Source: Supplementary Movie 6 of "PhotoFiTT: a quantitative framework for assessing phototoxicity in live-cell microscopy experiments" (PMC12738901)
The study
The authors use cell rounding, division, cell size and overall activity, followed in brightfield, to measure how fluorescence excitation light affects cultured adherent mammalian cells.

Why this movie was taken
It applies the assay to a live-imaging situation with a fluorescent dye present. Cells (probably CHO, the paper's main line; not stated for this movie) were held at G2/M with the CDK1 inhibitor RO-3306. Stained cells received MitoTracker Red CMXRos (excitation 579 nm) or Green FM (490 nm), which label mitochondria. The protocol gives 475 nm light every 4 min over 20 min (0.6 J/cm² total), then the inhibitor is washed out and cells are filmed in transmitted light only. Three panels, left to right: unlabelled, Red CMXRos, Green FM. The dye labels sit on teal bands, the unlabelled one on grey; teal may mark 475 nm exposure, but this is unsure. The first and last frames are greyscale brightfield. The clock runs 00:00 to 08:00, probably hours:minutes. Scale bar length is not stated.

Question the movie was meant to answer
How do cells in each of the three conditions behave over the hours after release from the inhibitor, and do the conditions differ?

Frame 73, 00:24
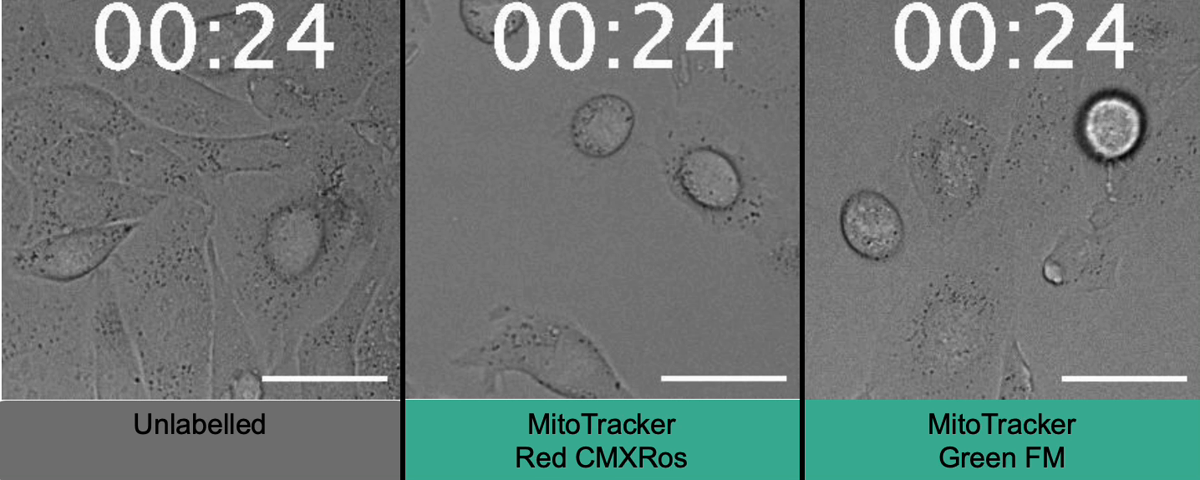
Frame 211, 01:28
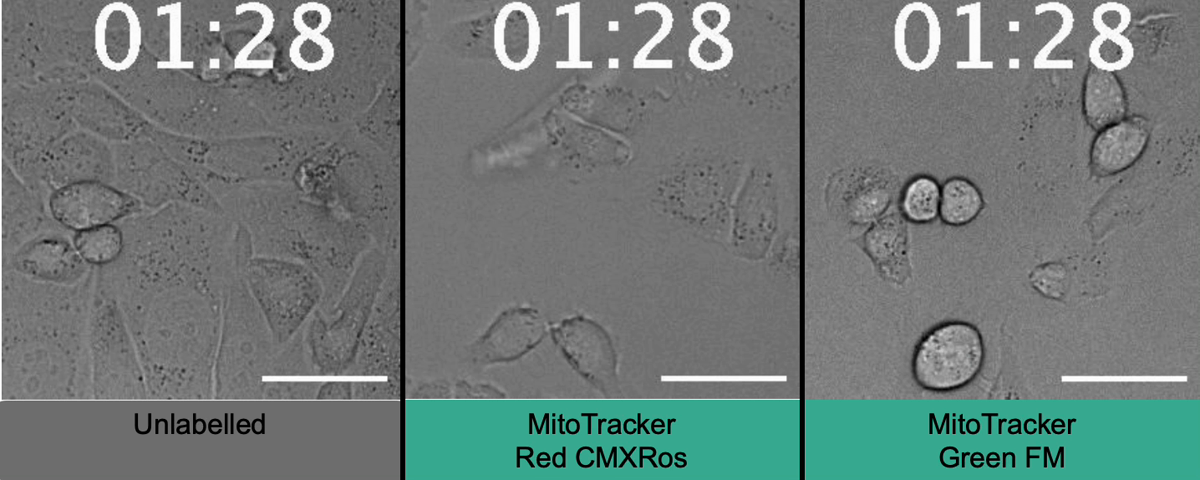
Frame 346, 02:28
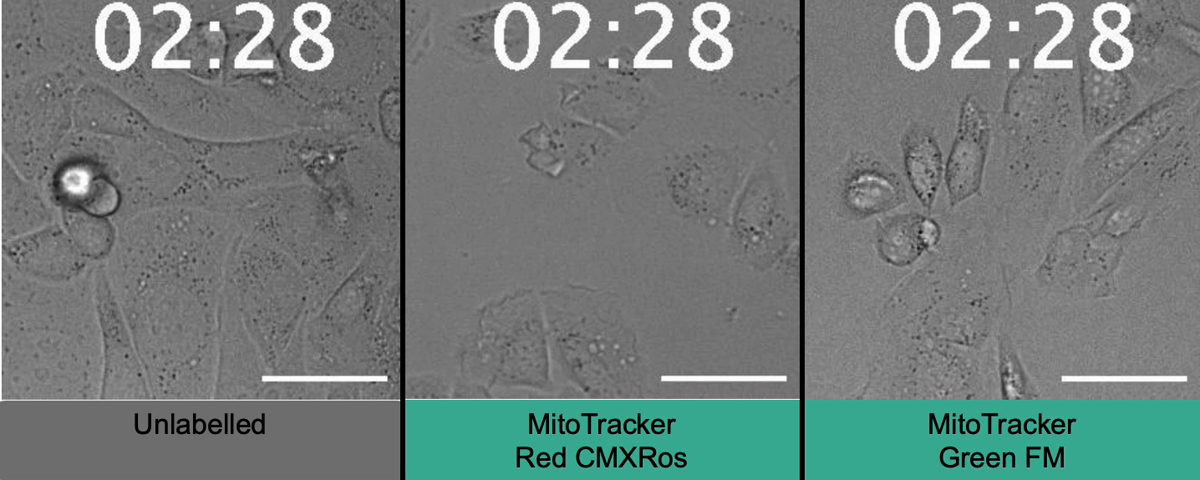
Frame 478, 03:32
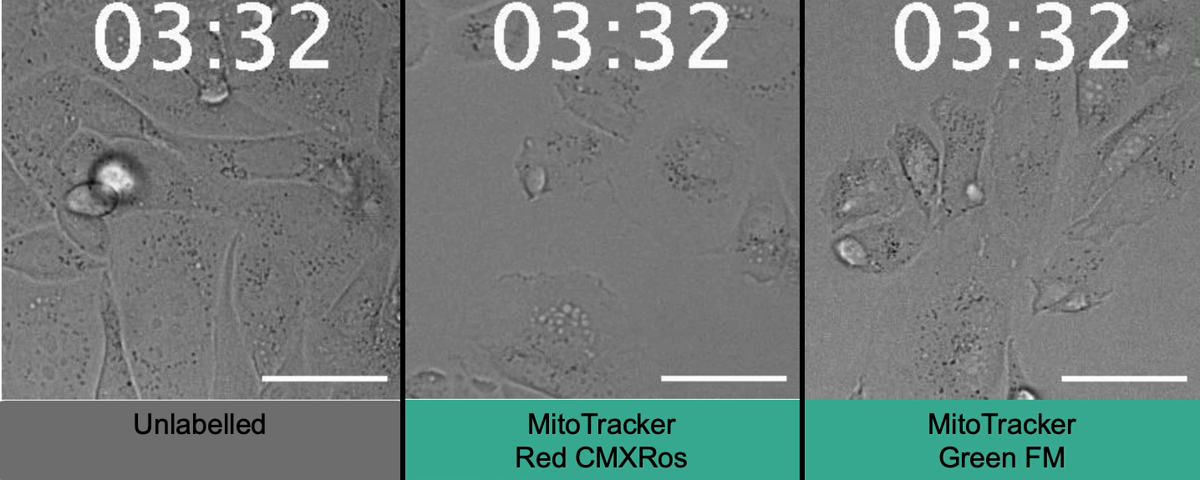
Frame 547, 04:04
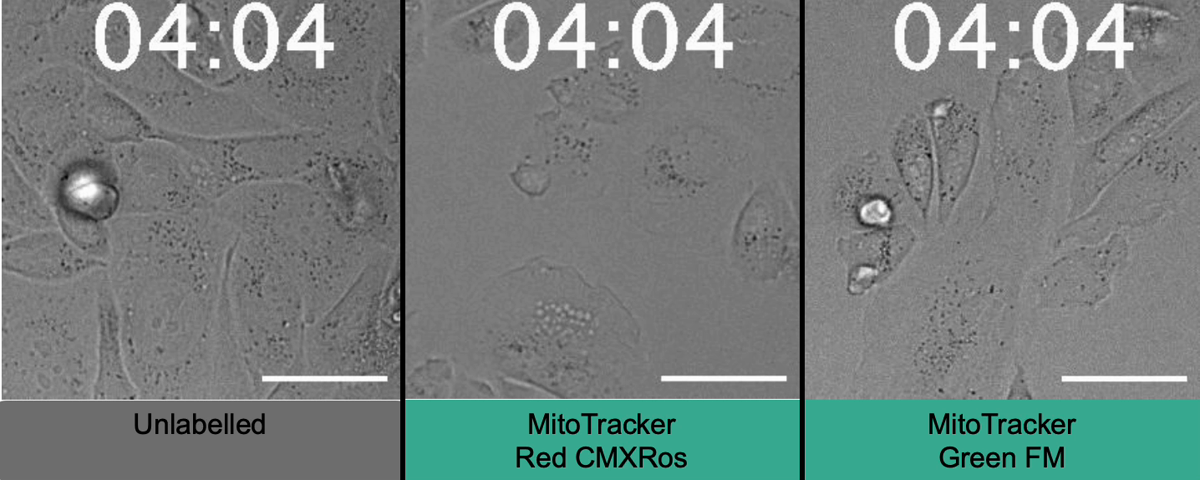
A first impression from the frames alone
A nearly finished division appears to reverse: two spread daughters become one broad cell. Seen: the cell furrows at about 01:20, a thin bridge joins two daughters at 01:28, and two spread cells lie side by side with a clear line between them from 01:40 to 02:36. The line shortens from about 02:40 and is gone by about 03:00. From then on one broad outline surrounds a single central cluster of pale bodies. Two granule clusters appear near 04:04, but no boundary returns. Known: a furrow can regress when abscission fails, leaving a binucleate cell. Inference: this one regressed more than an hour after furrowing, when both daughters were already flat, so the failure would lie in abscission and not in ring assembly. It occurs in a dye panel, but one cell cannot implicate the dye. Overlapping daughters remain possible.

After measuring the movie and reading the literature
Two freshly divided cells merge back into one
In one clear case out of nine divisions followed, a cell pinched into two, both halves flattened, and about 70 to 95 minutes after pinching the line between them disappeared, leaving what looks like one large cell for the remaining five hours.

What cannot be tested comes first: the movie has no membrane, DNA or midbody label, so an uncut bridge and two nuclei are inferences. What is seen is that 1 of 9 divisions followed appears to undo itself.

In the MitoTracker Red panel a cell furrows at about 01:20. Its daughters stay joined by a thin bridge with a bright dot, then flatten side by side with a line between them. The line goes in two stages. Its lower part drops from a score of about 44 at 02:28 to 12 at 02:36. Its upper part, weak until then, becomes a strong blunt notch, retreats, and is gone by 02:56. Opposite changes in the same frames argue against a loss of focus. The opening lies near the level of the old bridge, but the bridge itself was not followed through the hour between. Afterwards granules occupy the former gap, vesicles gather into one cluster, and one outline persists to 08:00.

The measurement has limits. Two detectors failed. The one kept never falls to empty background after the loss, and it scored near that floor at about 01:50, when a line was visible. Only the large drops are used; the later absence of a boundary rests on the eye and on the mixing of contents. It was not run on the other pairs.

Late regression of an uncut bridge is the best reading (about 80%); hidden overlap is the main rival. A second, probable case is in the Green panel (1 of 4) and a third, only possible, in the crowded unlabelled panel (1 of 2). In Movie 4, two HeLa pairs become single outlines with two nuclei, but none of their furrows was filmed, and the 0 J/cm2 panel has similar pairs of nuclei from the start. No cluster merged in the Movie 3 panels examined. These counts say nothing about dye, light or RO-3306. Mother size does not explain it: the largest cleanly outlined mother divided normally.

Fig. 3 and Supplementary Fig. S2e,f, the figures showing this experiment, do not plot the event, and word searches found no mention. Abandoned cytokinesis with a binucleate outcome is well known; the nearest paper opened is PMC12217976, which also uses RO-3306 release. What is left as new is small: one clear late reversal in an assay whose manual clock stops at two daughters. Counting binucleate cells at 4-8 h, with labels, in dye, light and inhibitor controls would decide whether it matters.

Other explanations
1) Overlapping daughters hide the boundary, about 12%. For: flat sisters overlap easily in brightfield, and the detector missed a visible line at frames 257-273. Against: a notch retreats, granules cross the line, and vesicles form one cluster that persists. 2) Refusion after true abscission, about 5%. For: 70-95 min is late. Against: opening near the level of the old bridge, though that level is approximate. Test needed: membrane or midbody marker; cannot be run. 3) Focus, contrast or splice artefact, about 3%. Against: upper and lower parts change in opposite directions in the same frames; boundaries of other Red and Green pairs stay visible in the sheets. 4) Dye plus light as cause: cannot tell from 3, 4 and 2 divisions per panel. 5) Large mothers fail: not supported. Fused: Red 4845 px, Green 4855 px; stayed divided: 3298, 4459, 3743, 3882, 5371, 3648 px, so the largest cleanly outlined mother divided normally; the unlabelled candidate's mask (6856 px) included a neighbour.

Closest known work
Nearest opened: PMC12217976 (passages). Human cells lacking BLM abandon cytokinesis under replication stress and become binucleate; it cites furrow regression with persistent DNA bridges (Steigemann 2009, not opened) and itself uses RO-3306 release. Same: cytokinesis abandoned with binucleate outcome, after G2/M release. Differs: engineered, labelled human cells. PMC5412395 (passages): review; v-Src causes furrow regression, seen by time-lapse, giving binucleate cells. PMC3411112 (passages): abscission checkpoint commentary. PMC10620154 (word search, no match for cytokinesis, binucle or furrow): light prolongs mitosis. PMC6702736 and PMC5943338: abstracts only. Left as new: only that one such event, with its timing, is visible in this phototoxicity assay's example movie.

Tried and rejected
Ridge and oriented-line detectors: granules swamped them. Length above threshold: also failed; it still reported 35-88 rows after the line was gone. First mother-size segmentation was clipped, redone; the size idea then failed, because the largest cleanly outlined mother stayed divided. Movie 3 0.6 J/cm2 cluster keeps internal boundaries. HeLa 0 J/cm2 pairs cannot be assigned to a filmed division. Dye-specific effect: untestable at these counts.

